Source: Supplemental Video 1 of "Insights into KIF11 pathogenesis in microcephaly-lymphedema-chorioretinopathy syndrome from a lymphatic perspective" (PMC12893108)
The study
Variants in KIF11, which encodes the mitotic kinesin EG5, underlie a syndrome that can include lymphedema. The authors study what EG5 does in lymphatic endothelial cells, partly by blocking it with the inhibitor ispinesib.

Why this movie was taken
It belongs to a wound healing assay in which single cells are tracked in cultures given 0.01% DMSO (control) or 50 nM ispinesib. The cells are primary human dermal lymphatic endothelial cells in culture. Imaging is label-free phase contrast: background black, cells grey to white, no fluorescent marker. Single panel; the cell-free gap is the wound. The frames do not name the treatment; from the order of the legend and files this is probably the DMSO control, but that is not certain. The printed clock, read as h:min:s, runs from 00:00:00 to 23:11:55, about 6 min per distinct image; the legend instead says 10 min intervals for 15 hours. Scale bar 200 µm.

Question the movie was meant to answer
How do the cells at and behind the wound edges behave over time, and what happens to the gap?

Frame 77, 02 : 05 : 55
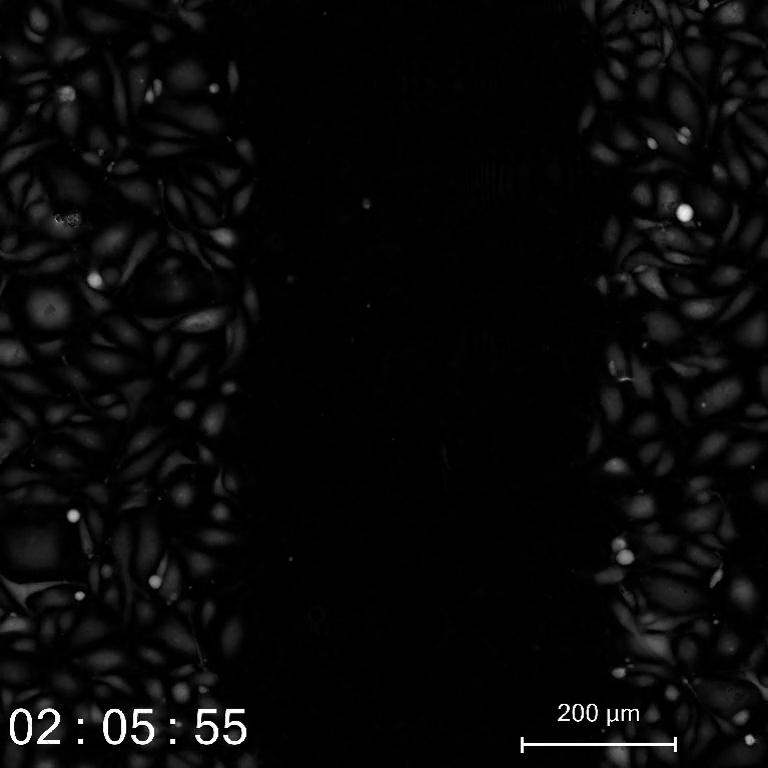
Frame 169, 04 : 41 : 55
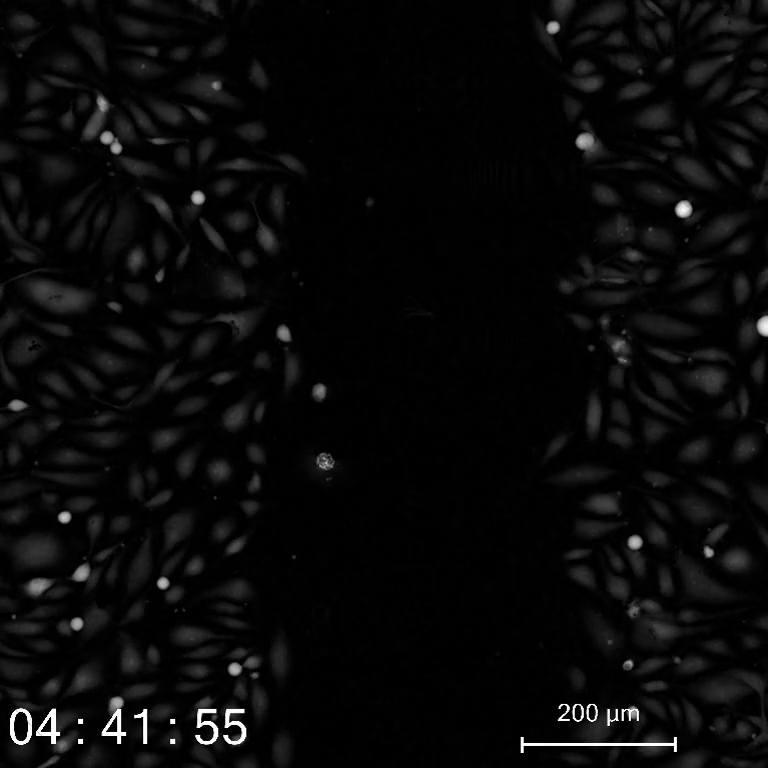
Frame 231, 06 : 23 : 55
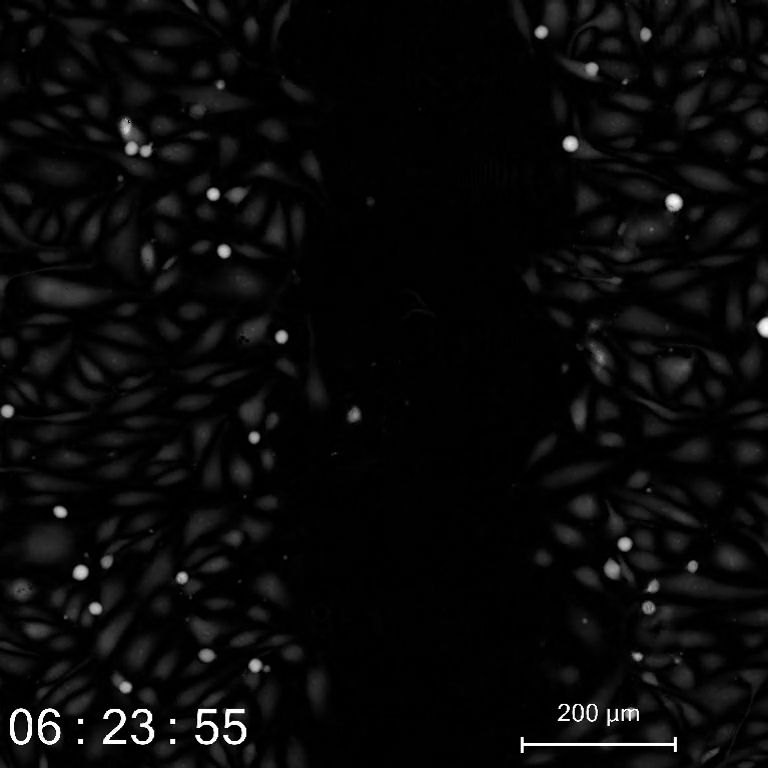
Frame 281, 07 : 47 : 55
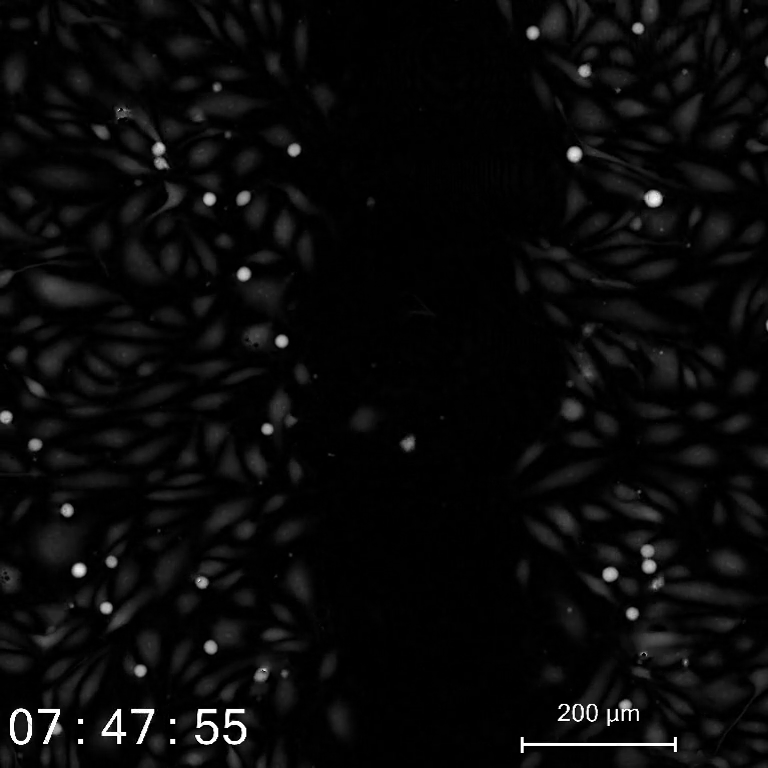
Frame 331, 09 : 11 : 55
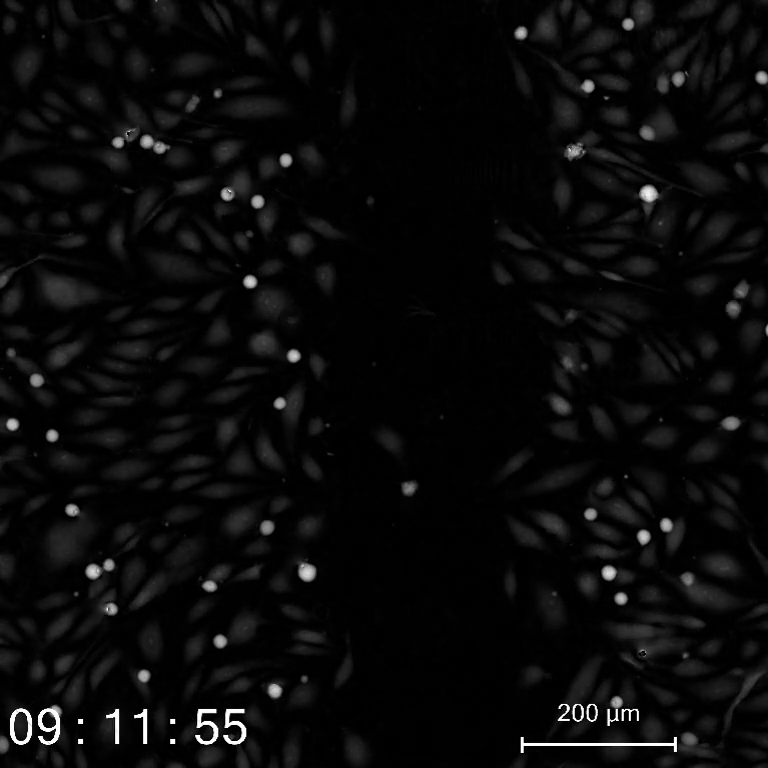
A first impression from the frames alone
Three cells that rounded in the first two hours all leave the round state about 13 to 14 hours later, by different routes. Seen: the right-sheet sphere, round from about 00:30, begins to flatten at 14:36. A left-sheet sphere that I can follow between sampled frames from about 00:35 erupts into blebs between 14:05 and 14:17. A second left-sheet cell, round from about 02:00, is lobed by about 15:05. Known: cells in prolonged mitotic arrest either slip or die, usually described as a race between cyclin B1 loss and apoptotic signalling. Inference: arrest duration may be similar across cells while its outcome differs, or something at about 14 to 15 h affected all of them at once. The cell that rounded near 05:00 and died near 12:15 is an exception, so this is a lead from very few cells. Arrest itself is inferred from shape.

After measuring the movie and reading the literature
Ispinesib-treated lymphatic cells stay round for many hours
In a movie that turns out to be the drug-treated one, 19 lymphatic endothelial cells that could be followed stayed round for about 4 to more than 16 hours, and 15 of them were seen to end by blebbing apart or flattening; the three cells that ended at similar times fit this wide spread, though a small local event cannot be ruled out.

The background guessed that this movie is the DMSO control. It is not. The pale disc in the gap of Figure 7B's control panel is in Supplemental Video 2, and the ispinesib panel at 15 h matches this movie's spheres and open gap. These are lymphatic endothelial cells in 50 nM ispinesib, a dose that gives monopolar spindles in the paper's fixed cells. In control, round phases are mostly about an hour, and about 6 of 17 detected ones visibly end in division.

The reader's three cells are real, 3 of 3. Two are followed without a break: one rounds at 0.5 h and blebs at 14.2 h, the other rounds by 1.9 h and is lobed at 15.1 h. The large sphere rounds at 0.5 h and flattens from 14.6 h, but jumps about 90 um at 12.4 h, so its identity is probable. A fourth early cell flattens at 15.5 h.

Are arrests alike in length, or did one event strike at 14 to 15 h? The needed tests were exit against entry, duration spread, and exit rate over time, on 19 traceable cells. With still-round cells treated as censored, exit follows entry with slope 1.13 (0.68-1.79), and 1.27 (0.65-2.67) after dropping five uncertain cells; a shared event predicts near zero. Among later-rounding cells alone the interval is wide, 0.10-3.13.

One count speaks against this: 5 of 15 hand-scored exits fall between 14.0 and 15.6 h, a high rate. Four of these are the early cells that prompted the question. In 82 automatic tracks not chosen by fate, only one ends in that window; the number of round objects does not dip; and 1 of 13 later-rounding cells still round at 14.0 h left then. A field-wide event is unlikely, a small local one is not excluded. Automatic track ends do peak at 12 to 14 h, but cell displacement shows no matching distinctive rise.

A strict timer also fails: among 15 later-rounding cells, 3 exit before 12 h and 6 stay round beyond 14.2 h. What remains is a broad spread with median near 13.5 h, nine ends by blebbing and six by flattening.

That is the known behaviour under kinesin-5 inhibitors (PMC3006339). Only the cell type is new. Seen: rounding, its length, blebbing, flattening. Untested: mitotic state, slippage, cause of death, and any effect on wound closure. One field, one treated movie, a convenience sample, and a clock that disagrees with the stated 10 min interval limit all numbers.

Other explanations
1. A shared event at 14-15 h. FOR: in the hand-followed set 5 of 15 exits fall at 14.0-15.6 h (0.21 per cell-hour, against 0.02 at 8-14 h and 0 at 15.6-18 h); that window was chosen after seeing these cells, and 4 of the 5 are the early cohort. AGAINST: 1 of 13 cells rounded after 3 h and still round at 14.0 h left by 15.6 h; in 82 automatic long round tracks, not picked by fate, 1 ends in that window, the lowest rate of any (0.016 per cell-hour, against 0.04-0.16), noting that track ends include tracking losses; the round-object count does not dip (37.6, 38.4, 39.5 at 13, 14, 15 h); shuffled durations give as many clustered exits with p=0.53 (18-cell table without the fourth early cell). A field-wide event about 4%; a local or early-cohort event about 10%.
2. A strict timer near 13-14 h. FOR: the four early cells agree within 0.9 h (random draws: 3.0% for three cells, 0.5% for four, a check, post hoc). AGAINST: of 15 cells rounded after 3 h, 3 exit before 12 h, 5 at 12-14.2 h, and 6 are round beyond 14.2 h. About 5%.
3. A mechanical disturbance near 12-14 h. FOR: automatic track ends peak at 12-14 h (12 ends, 0.157 per cell-hour), and unmatched objects rise to 1.8 per frame at 13 h. AGAINST: equal rise at 19 h, and the median step is flat. Not supported; losses through contact are likelier.
4. Dead or unattached cells. Most are seen rounding from a spread state. The sphere and first left cell began amid post-plating rounding, so they are weaker cases: about 5%.
5. Identity swap: about 10% for the sphere, 20% for the fourth cell. Phase-unwrapping explains black cores, not blebs or lasting flattening.

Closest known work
Nearest: PMC3006339 (opened). Kinesin-5 inhibitor, single-cell phase timing, broad durations (with caspase block: MCF7 12.4 h, A549 18.6 h, HeLa 28.4 h), death and slippage competing independently. Same drug class, readout and logic; cancer lines. What is left as new is only the cell type: arrest-length estimates from 19 lymphatic endothelial cells.
PMC5997697 (opened): broad death and slippage times in RKO cells, including under Eg5 inhibitors.
PMC12832742 (opened): KSP inhibitor; heterogeneous durations, most RPE1 cells slip.
PMC3926828 (opened): Eg5 inhibition limits HUVEC and LEC growth; no single-cell arrest durations in the passages read.
PMC4452773, PMC4868679 (search abstracts only).

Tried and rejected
Strict and loose automatic tracks break or swap at contacts, so fates were read by eye and clustered or jumping cells dropped. Event-only slope 0.79 (SE 0.32) was replaced by the censored fit. Death versus flattening durations: p=0.26, 9 versus 6, low power. The after-3 h censored slope barely excludes zero. In control, some long round tracks are ragged blebbing objects: the absence is of smooth long-lived spheres, not of all long round objects.

